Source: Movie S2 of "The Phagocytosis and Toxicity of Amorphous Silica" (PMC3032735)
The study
The authors add silica particles, crystalline or amorphous, to cultured macrophages and to other cell lines, and use live imaging and fixed-cell assays to examine how cells and particles interact and how the cells respond.

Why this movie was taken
It follows one cell type, MH-S (a mouse alveolar macrophage line), before and after addition of amorphous silica: spherical Allsphere particles, nominal diameter 3 µm, at 25 µg/cm2. Single grey-scale panel, DIC (transmitted light), 63x oil objective, cells at 37°C in CO2-independent medium. The medium contains 0.2 µg/ml propidium iodide, a dye that stains nuclei of cells whose membrane has become permeable; whether its signal is displayed in this file is unsure, and the two frames checked show only grey. One image per minute; the printed clock, read as hours:minutes, runs 00:00 to 19:56 (caption: 19.5 h). The first frame is before particle addition; the exact time of addition is not stated. No scale bar.

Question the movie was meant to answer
How do the cells and the added particles interact, and what, if anything, changes in the cells over the recording?

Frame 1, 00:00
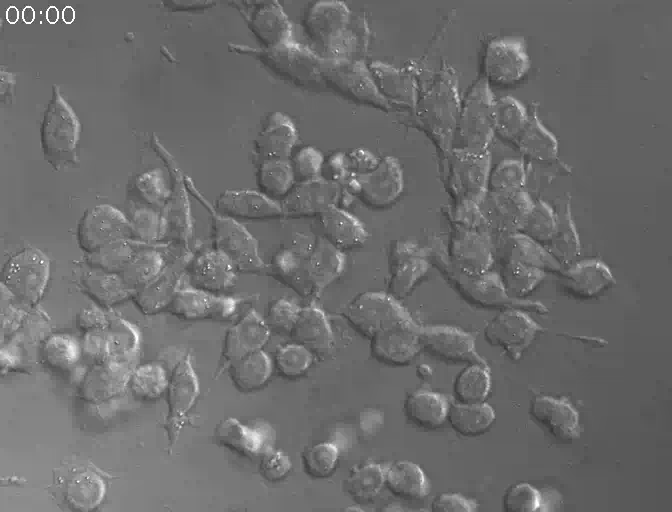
These MH-S cells are alveolar macrophages, the lung's resident scavengers, and here they are still resting, before any silica is added. In other studies, such cells bind unopsonised silica through scavenger receptors such as MARCO, draw it in with an actin-driven cup, and deliver it to phagosomes that fuse with lysosomes. Silica can damage that compartment, leak its contents into the cytosol and kill the cell. The experiment asks whether 3 µm amorphous spheres are taken up, and whether the cells then survive; propidium iodide would enter nuclei only after the plasma membrane fails, but no such signal is evident here.

The population is mixed, as is common for a semi-adherent line. Many cells are spread or spindle-shaped, gripping the substrate with long processes and fine spikes and crowding into clusters, while others are round and probably loosely attached, some sitting above the focal plane. Most have smooth outlines, and nuclei can be made out in several, consistent with intact cells. One group carries refractile, bleb-like bodies and may include a dying cell, so some background death is possible. Small refractile granules, probably lysosomes or lipid droplets, already dot the cytoplasm; they must not be mistaken later for ingested silica.

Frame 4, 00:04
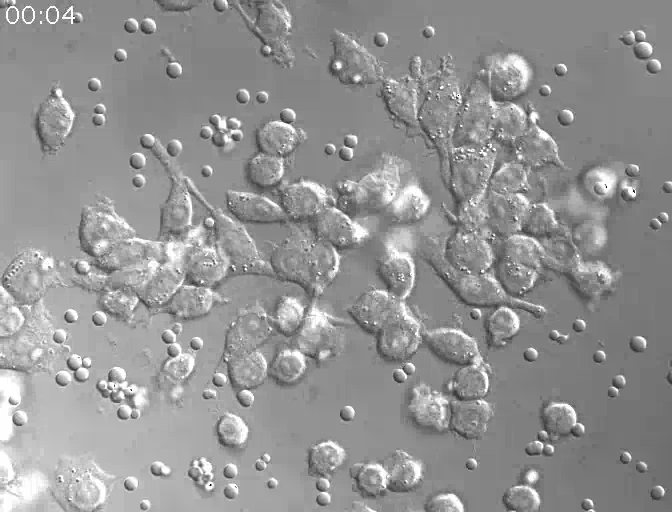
The macrophages now meet the silica, but so far this is contact by sedimentation rather than proven uptake. A few spheres have settled by 00:02 and many more by 00:04, singly and in clumps, mostly on bare substrate. Some rest against cell bodies or processes, including several beside a round cell. Attachment may be starting there, but no sphere is clearly enclosed; the small cytoplasmic granules remain well below sphere size.

Adding the particles probably also disturbed the culture. By 00:02 a cluster and part of a chain of spread cells have gone, so being spread did not guarantee firm adhesion. One cell with a long tail now appears rounded, probably after its attachments were released by flow. The main clusters hold on, still intact.

Several cells show rough, fringed margins by 00:04. This may be actin-driven ruffling, perhaps a response to handling or particles, but focus has also shifted, making fine edges and granules clearer.

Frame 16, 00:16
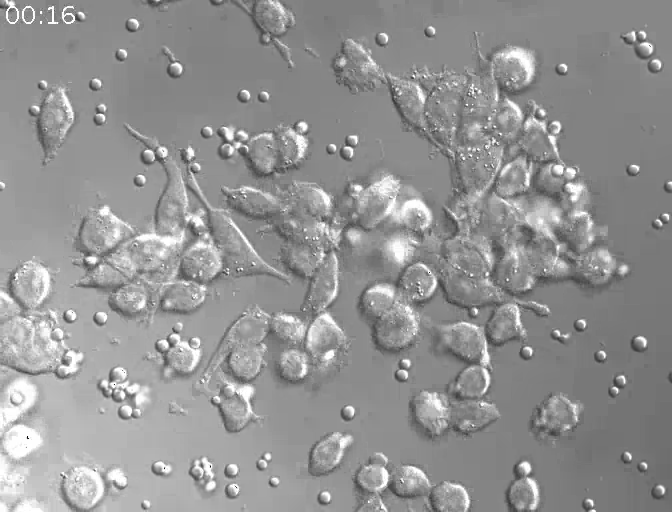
The macrophages are now actively gathering silica. Spheres on bare substrate hold their positions, while those near cells move toward them, so drift or flow cannot explain the movement. Along the outer edge of the large cluster, two spheres are drawn onto a spread cell, one slowly and the other mostly between 00:12 and 00:16. Spheres also collect at the tip of a long process. The pulling is probably done by thin actin-based filopodia that bind silica and retract, though such tethers are not resolved here.

An isolated round cell shows the fastest capture: the spheres beside it gather against its body by 00:08, and by 00:16 the cell is ruffled and irregular, with few distinct spheres left outside. They have probably been engulfed, but DIC cannot exclude spheres lying over or under the cell.

Other round cells elongate or put out processes, suggesting recovery from the disturbance or a response to particle binding. No cell shows clear signs of silica-induced death.

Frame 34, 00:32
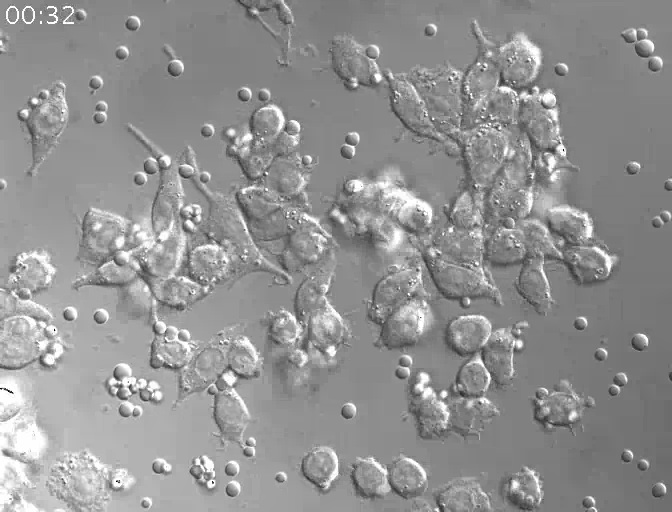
The macrophages are re-adhering and continuing to collect silica, and in a few places binding may have passed into engulfment. The clearest case is a lone round cell below the large cluster: it carries one sphere as a cap until about 00:24, then by 00:28 turns ruffled and the separate sphere is gone, while untouched spheres nearby stay put. That fits an actin cup closing within minutes, though DIC cannot exclude a sphere hidden under or over the cell.

Elsewhere spheres remain on the surface: several line the margin of an isolated spindle cell, and those on the long process are still there. The ruffled isolated cell I suggested had engulfed its spheres still shows sphere-sized bodies at its rim, so its uptake was probably incomplete.

Several smooth, round cells flatten and grow spiky edges, and neighbouring groups join up, consistent with recovered adhesion and motility. A raised central group looks wrinkled and irregular; ruffling or injury could explain this, but death is not established.

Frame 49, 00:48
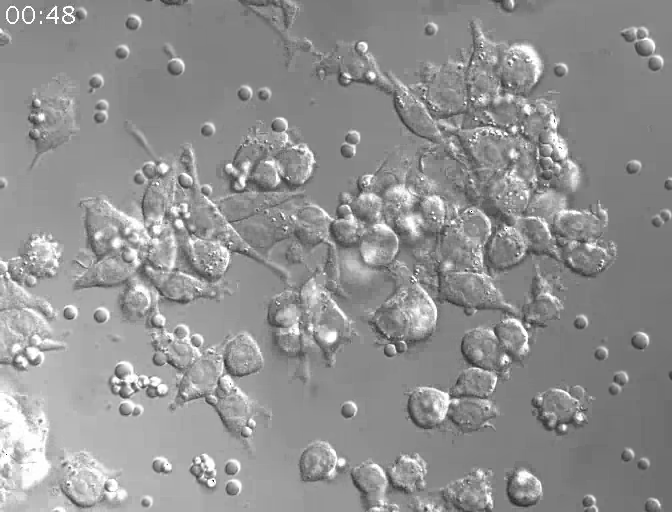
The macrophages keep foraging and reshaping, and capture continues at a distance. Below the central group, two neighbouring spheres stay put until 00:40, then cross a bare gap together by 00:44 to the edge of a rounded cell pair; free spheres elsewhere hold still. A retracting filopodium or thin veil probably pulled them.

Further below, a rough cell carrying a heap of spheres becomes smooth and round between 00:40 and 00:44, and the heap is no longer visible. Rapid engulfment is likely, though the spheres may be hidden under or over it. By contrast, the isolated ruffled cell still wears spheres around its rim, and the lone spindle cell spreads into a broad, fringed sheet with its spheres along one side.

The wrinkled central group now resolves into mostly rounded cells and extends a thin sheet toward the large cluster, which argues against wholesale death. One large, smooth round body persists there from 00:36; it could be a raised cell or a swollen, injured one.

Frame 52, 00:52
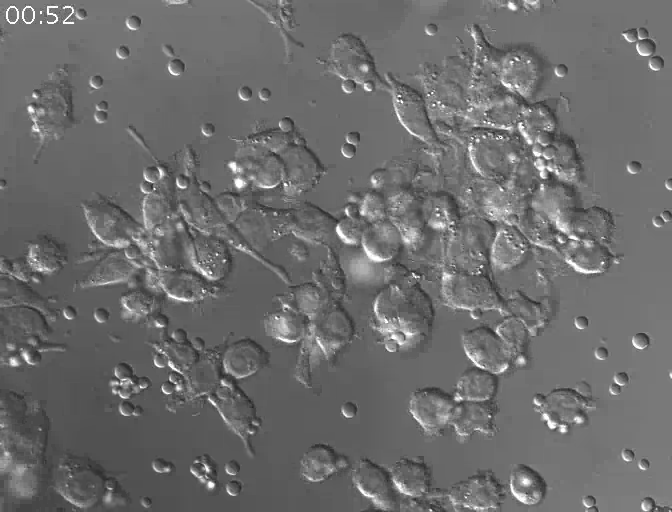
The macrophages pull hard enough to break up silica clumps. Below the left-hand cluster, a few spheres on the near side of an aggregate separate by 00:50 and end up against a spread cell whose fringed margin has also advanced toward them; the rest of the clump barely moves. The cell's grip therefore exceeded the adhesion between those particles, probably through receptor-bound membrane pulled by actin and myosin. They stay at its edge at 00:52, so this is capture, not yet uptake.

The two spheres below the large rounded cell near the central group now lie within its outline, consistent with a cup advancing around them, though overlap in DIC remains possible. The ruffled isolated cell still wears its spheres, so binding often outlasts any quick engulfment.

Meanwhile, the cell at the upper tip of the large cluster loses its thin link to a neighbouring process and rounds up. The overall darkening reflects illumination and gives no evidence of cell damage; outlines and several nuclei remain clear.

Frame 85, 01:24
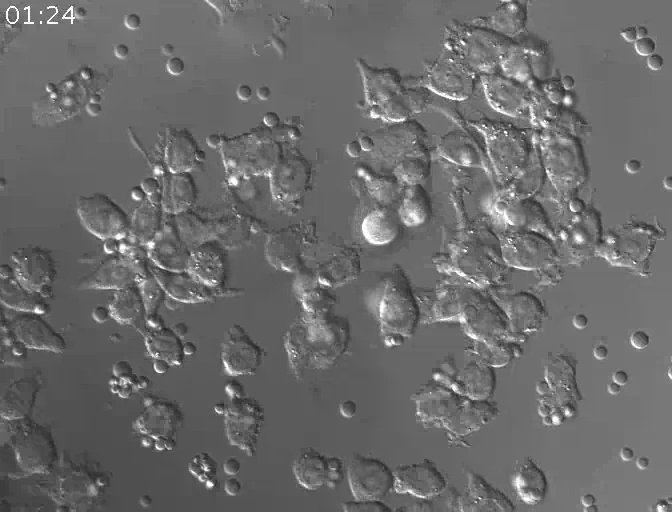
The macrophages are now using migration as well as retraction to gather silica, and their clusters loosen as they move. The sheet joining the central group to the large cluster thins by 01:02, then pulls back to leave a widening bare gap, probably as cell contacts and substrate adhesions yield to contractile force. Below the left cluster, a joined group separates into single cells by about 01:12. One crawls toward the silica clump and ends up carrying spheres along its lower edge, while a free pair below it disappears from its place.

Between 01:18 and 01:24 a spreading central cell reaches another pair and one sphere swings round, consistent with a membrane pull. The isolated ruffled cell elongates, its spheres now concentrated toward one end.

The two spheres I thought a rounded cell was enclosing still sit at its lower edge, so that cup was unproven. The smooth round body persists; its viability remains unresolved, but continued motility elsewhere argues against widespread early toxicity.

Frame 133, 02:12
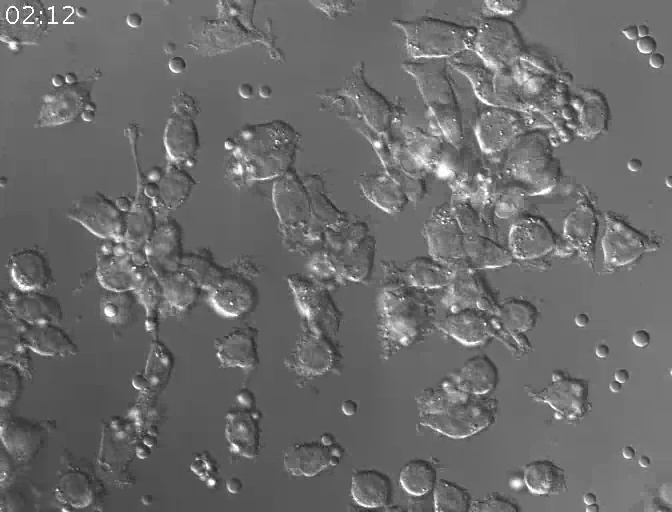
The macrophages keep dismantling silica clumps and rearranging what they have bound. The aggregate below the left cluster is joined to the sphere-bearing cell beneath it by 01:32 and is strung into a row by about 01:44, while its far end stays near its old site. Then it gives way within two minutes: between 01:56 and 01:58 the site empties, and spheres lie against the cell above as well as the one below. Tension probably built up from both cells until the particles' hold on one another and on the substrate failed. A smaller, untouched clump keeps its position.

On the two-cell group left of centre, rim spheres gather to one side by 01:32 and look fewer by 02:12. Inward-flowing cortical actin probably sweeps bound particles together, a plausible prelude to uptake. The lower-right lone cell also shows fewer distinct spheres after 02:04, but internalisation remains unproven. The isolated ruffled cell still wears several.

The gap beside the large cluster was temporary: the central group moves back into contact by about 01:48. Its smooth round bodies travel with it, then lose their distinct outlines by 02:12; defocus, flattening or breakdown could explain this. Other cells remain motile and intact-looking, so widespread toxicity is still not evident.

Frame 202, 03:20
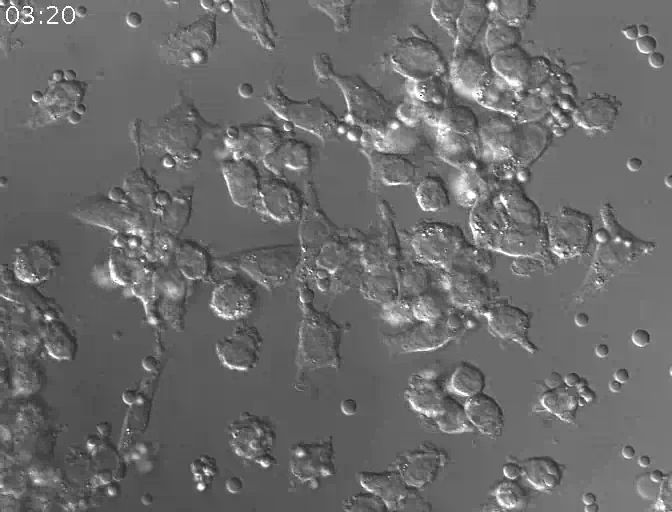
The macrophages are still migrating and foraging about three hours after first binding silica, so bound particles have not stopped their actin machinery. Cells from the central column spread sideways and by about 02:46 join the left cluster, with contacts also reaching the large cluster. Spindle cells and broad sheets coexist with rounder cells.

One capture shows how spheres are reeled in. Both members of a free pair hold still until 02:42. At 02:44 a thin, straight process about one sphere diameter long joins one of them to a cell of the group below; by 02:46 the process slants toward the adjoining spread cell and the sphere starts to move. By 02:52 it has travelled nearly two sphere diameters (about 5 µm) to that cell's margin, while its partner has not moved. The process is probably a filopodium that bound and retracted; macrophage filopodia also hook surface-bound bacteria before a lamellipodium lifts them (PMC3791455). Another sphere reaches an adjacent spread cell by 02:52.

The lower-right lone cell again clearly wears several spheres, so their earlier loss from view was probably concealment, not uptake. The upper-left cell also keeps its rim spheres for hours.

The lower-left corner becomes a rough, blurred mass from about 02:24, probably by piling up. From about the same time a smooth, pale bulge persists beside a sphere-bearing cell at the field edge; early swelling would fit, but most of that cell is out of view.

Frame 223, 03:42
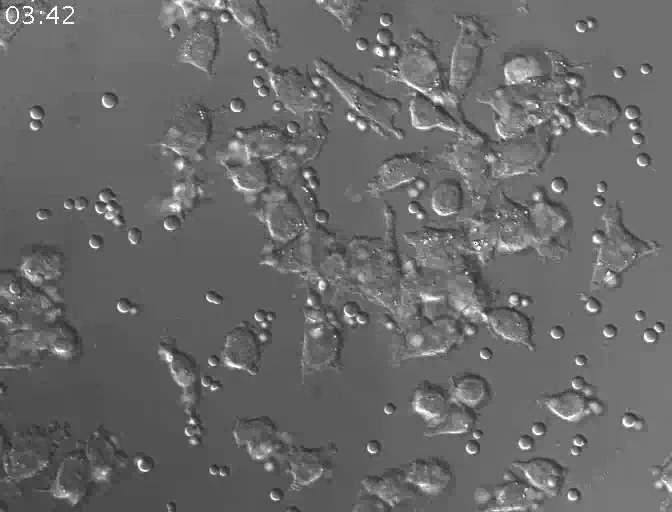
For the first 20 minutes the macrophages keep remodelling: at the right of the network, a rounded, vacuole-like group flattens into a ruffled sheet by about 03:28, and this reaches toward the neighbouring spindle cell by 03:38. Between 03:40 and 03:42 the culture is abruptly disturbed. The left cluster, the upper-left sphere-bearing cell and many raised cells in the central network vanish together, while numerous spheres appear on bare substrate. This is far too fast and widespread for migration. Almost none of the old free spheres keeps its position, yet the number of isolated spheres roughly doubles. Fluid flow from a second silica addition is the best explanation; resuspension of existing particles could contribute.

The loss therefore sorts cells by adhesion and does not show toxicity. The spread spindle cell and the cell with a long upright process hold on, but the pale bulge at the field edge is gone. The lower-left mass thins to separate, outlined cells, supporting piling up over breakdown. Many new spheres lie apart from cells, giving a fresh baseline for capture; uptake remains unproven.

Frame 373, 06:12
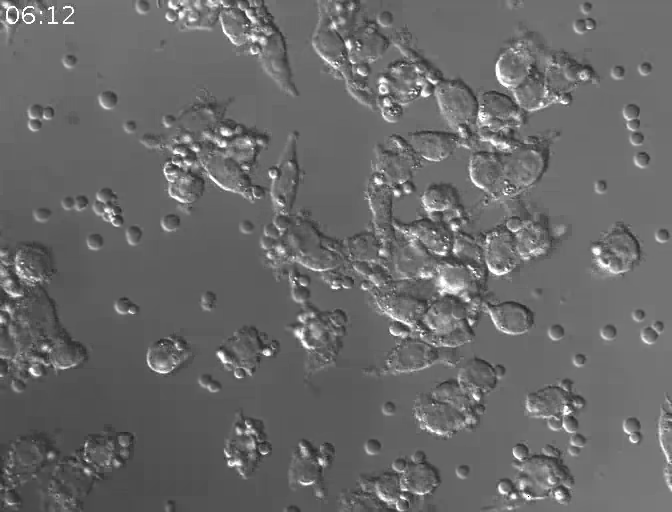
The macrophages are collecting the new silica wherever they can reach it, and one now gives the clearest engulfment so far. In the central gap a ruffled cell extends a short process to a free sphere at 04:36; the sphere is drawn to its tip by 04:40, membrane reaches round the far side at 04:42, and from 04:44 the sphere lies inside the outline with cell margin beyond it. It is still there at 05:08 after the cell has changed shape. An actin cup closing within about five minutes fits, although DIC cannot exclude a sphere trapped beneath the cell.

Supply is limited by reach. The upper-left group carries a heap of spheres by 04:32 and still has it at 06:12, while the clump on bare substrate below it barely moves. Of 48 isolated spheres counted at 03:54, about 31 are still in place at 06:12.

Several isolated cells retract into compact, knobbly bodies. The trailing lower-left spindle shortens by 03:54, and the right-hand triangular cell rounds progressively. Membrane and actin committed to particles could reduce spreading; recovery from flow or early stress could also contribute. Many spheres remain at rims, including those on a lone rough cell outside the network for the whole interval.

The network also remodels: a thin process spanning the gap has gone by 05:48, and rounder cells replace many flat ones. Protrusion continues, and death is not established.

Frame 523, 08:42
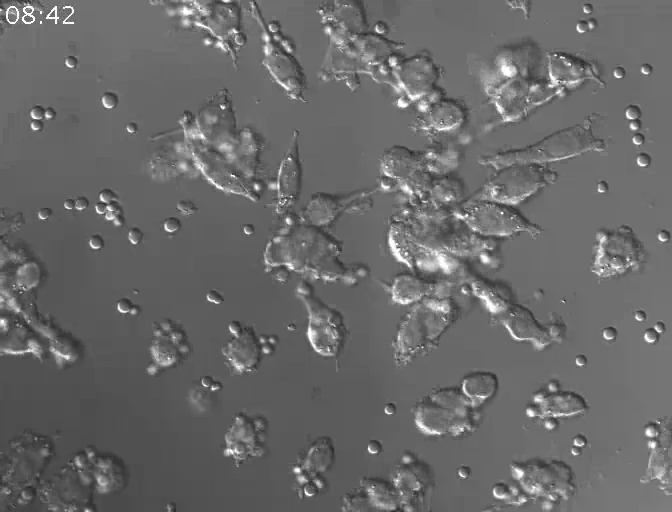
The macrophages are trading the connected network for individual migration, so hours of silica contact have not stopped their polarity or contractility. The ring at the centre breaks open: a right-hand pair separates and elongates between 07:02 and 07:52, leaving spindle cells radiating from a piled-up core. A cell from the ring's left limb crosses the gap and reaches the left-hand group by 08:42. Weakened contacts and actin-driven protrusion probably underlie this dispersal.

Migration also extends foraging. The teardrop cell at the network's lower edge stretches outward, and its tip now occupies the site of a formerly free sphere. The sphere-laden cell below the left group becomes smoother and tailed by 07:28, with fewer distinct spheres, consistent with uptake, concealment or loss.

Some cells fare differently. One beside the upper-left group becomes a pale, rounded disc by 08:16, then blurs; another balloons at the upper right from 07:28. Detachment upward or swelling injury could explain both; death remains unproven. A smooth round cell also shrinks into a knobbly, sphere-rimmed body.

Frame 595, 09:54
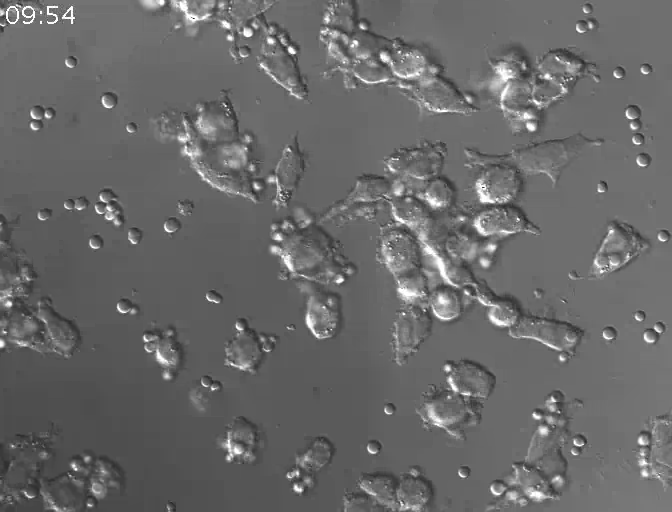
The macrophages keep migrating and reeling in cargo, and some that had compacted now respread. The cell I described as having joined the left-hand group kept a process anchored in the central core. Between 09:18 and 09:42 its body spreads along that bridge, and by 09:54 it sits against the core trailing a tail, so the crossing was reversed, probably by contraction toward the stronger adhesion.

A raised, bright heap between the core and the upper-right group travels stepwise along a thin process and reaches the latter by about 09:18. A second, smaller body follows along the same path by 09:36, after which the process is gone. Round, sphere-sized bodies in the heap fit silica drawn in by a retracting tether, though debris is possible.

The right-hand knobbly cell spreads into a triangle from 09:06, with sphere-sized bodies inside its outline, and from 09:30 it holds out a thin, bulb-tipped process. That makes its earlier rounding reversible and strengthens the case for uptake, though vacuoles or overlap remain possible. A spindle cell right of the core rounds up instead. The upper-right balloon shrinks to a granular body; recovery or collapse could explain this. Death remains unproven.

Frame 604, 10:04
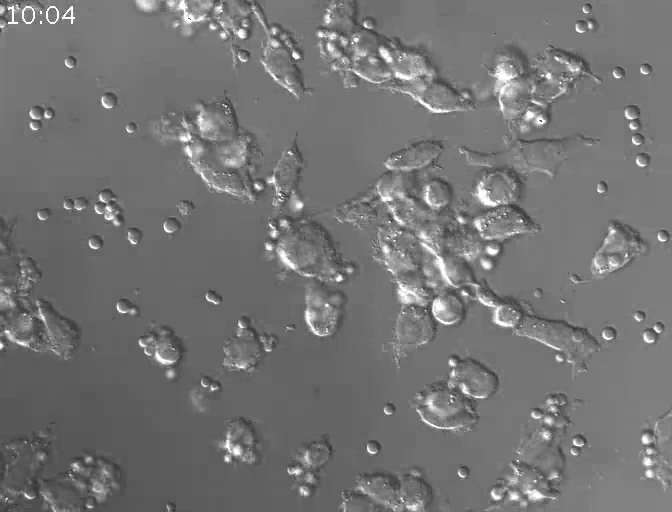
The macrophages in the central core are still redistributing their bodies by contraction, which continues the return I described last time. The cell drawn back along its bridge pulls its body fully against the core and rounds up by 10:00. Its tail thins to a thread still reaching the sphere-bearing cell on the left, with a ragged patch of membrane beside it. The rear adhesion has evidently not let go, so the thread is probably a retraction fibre under tension.

The core's uppermost cell does the opposite: its ruffled body narrows into a smooth-edged spindle between 10:00 and 10:04 and opens a small gap from the cells beneath, perhaps preparing to leave. At the far end of the chain, the elongated cell pushes a frayed leading edge outward.

Foraging adds little here, as free spheres hold their positions. The triangular cell reshapes slightly while its sphere-sized bodies remain inside, which suits uptake without proving it. Death is still not evident.

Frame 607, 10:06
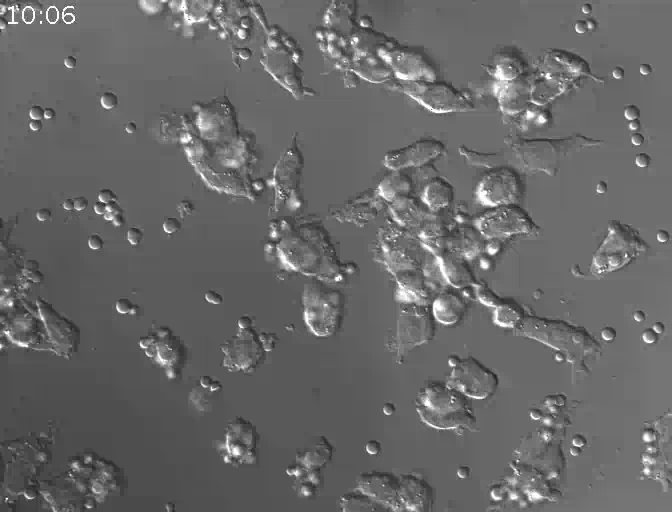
Over these two minutes the macrophages mostly make small cortical adjustments. The core's uppermost cell stays separated from the cells beneath, but its tapered ends become blunter, as if they were retracting slightly. Its narrowing has not yet led to departure. The ragged membrane left of the core also draws in, and its thread to the sphere-bearing cell is no longer continuous. The retraction fibre may have thinned or snapped, but this frame's coarser image could hide it, so release of the rear adhesion is unproven.

Protrusion continues elsewhere: the spindle cell at the upper left extends a short new tip, and a raised upper-right cell shows a pointed spike, probably both actin-driven. The triangular cell's thin, bulb-tipped process changes from straight to curved, so it is flexible and being moved. A knobbly cell at lower left elongates toward the sphere just below it, and the two now touch.

Free spheres hold their places. The triangular cell still contains both of its sphere-sized bodies. No clear engulfment or death is visible.

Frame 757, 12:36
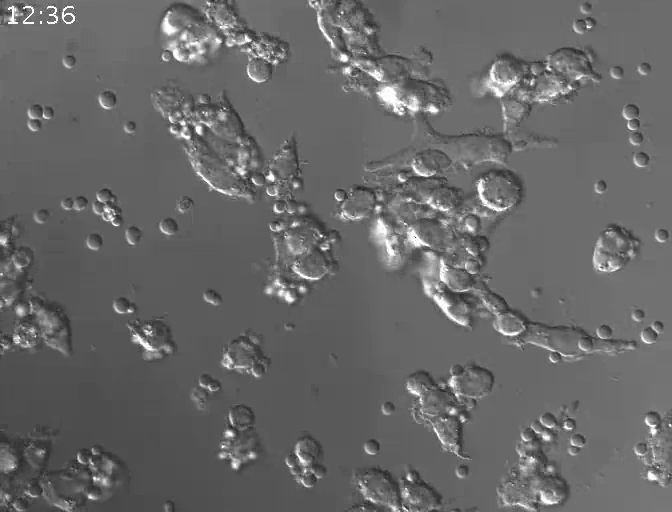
The macrophages are diverging: some remain strongly motile while others round up, swell or lose cell detail. The uppermost core cell rejoins by about 10:12, so I was wrong that it might be leaving. Nearby, the flat spindle cell sends a broad arm to the upper chain by 11:20, which thins to a link, then spreads across the core's top. This is sustained protrusion after hours with silica. At the lower right, the elongated cell extends a tapered tip to a pair of free spheres.

Below the left-hand group, a sphere-bearing cell swells between 10:06 and 10:24 into a smooth, pale disc with its spheres gathered at one side, then fades over the next hour, leaving a bright heap at that site. This is the best candidate yet for lytic death, though lifting out of focus remains possible. An isolated knobbly cell at the bottom pushes out a smooth ball by 11:08 and keeps it for over an hour, as if pressure had forced membrane off a weakened cortex. Beside the core, another cell turns compact and granular, then is lost from view by 12:12; apoptosis with detachment or burial in the core could explain that.

The triangular cell rounds again, still containing sphere-sized bodies. The upper-left spindle collapses into knobbly bodies between 11:50 and 12:00. Injury is increasingly plausible, but without visible propidium iodide, death remains unproven.

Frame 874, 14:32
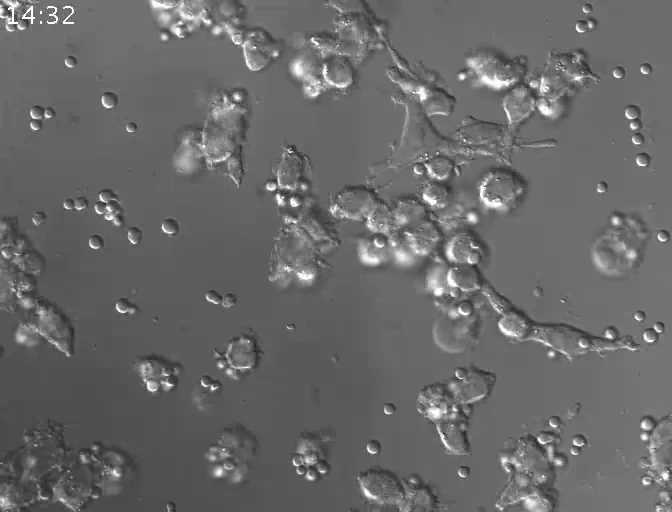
Ballooning now affects more macrophages, strengthening the case for injury while neighbours stay motile. The right-hand formerly triangular cell, still carrying sphere-sized bodies, puts out a smooth, pale swelling by 13:34 and becomes a blurred, enlarged body by 14:32. At the core's lower edge, a smooth disc emerges by 14:04 and is larger and paler by 14:32. The isolated bottom cell that had pushed out a ball grows a pale, blurred region beside its spheres from about 13:06. Loss of cortical support and osmotic swelling would fit early lytic death, possibly after lysosomal damage, but lifting out of focus remains possible and no propidium iodide signal is visible.

The upper-left sphere-laden group releases its neighbour by 13:34 and compacts, with a pale rounded body bulging from it.

Contractility persists: by 13:16 the upper chain divides into a rounded cluster and a thin spindle, while the flat cell below keeps spreading, its concave edge probably under tension. Left of the core, another sphere-bearing cell flattens and shows fewer distinct spheres, so uptake or concealment is possible. The elongated lower-right cell still has not captured the free pair at its tip.

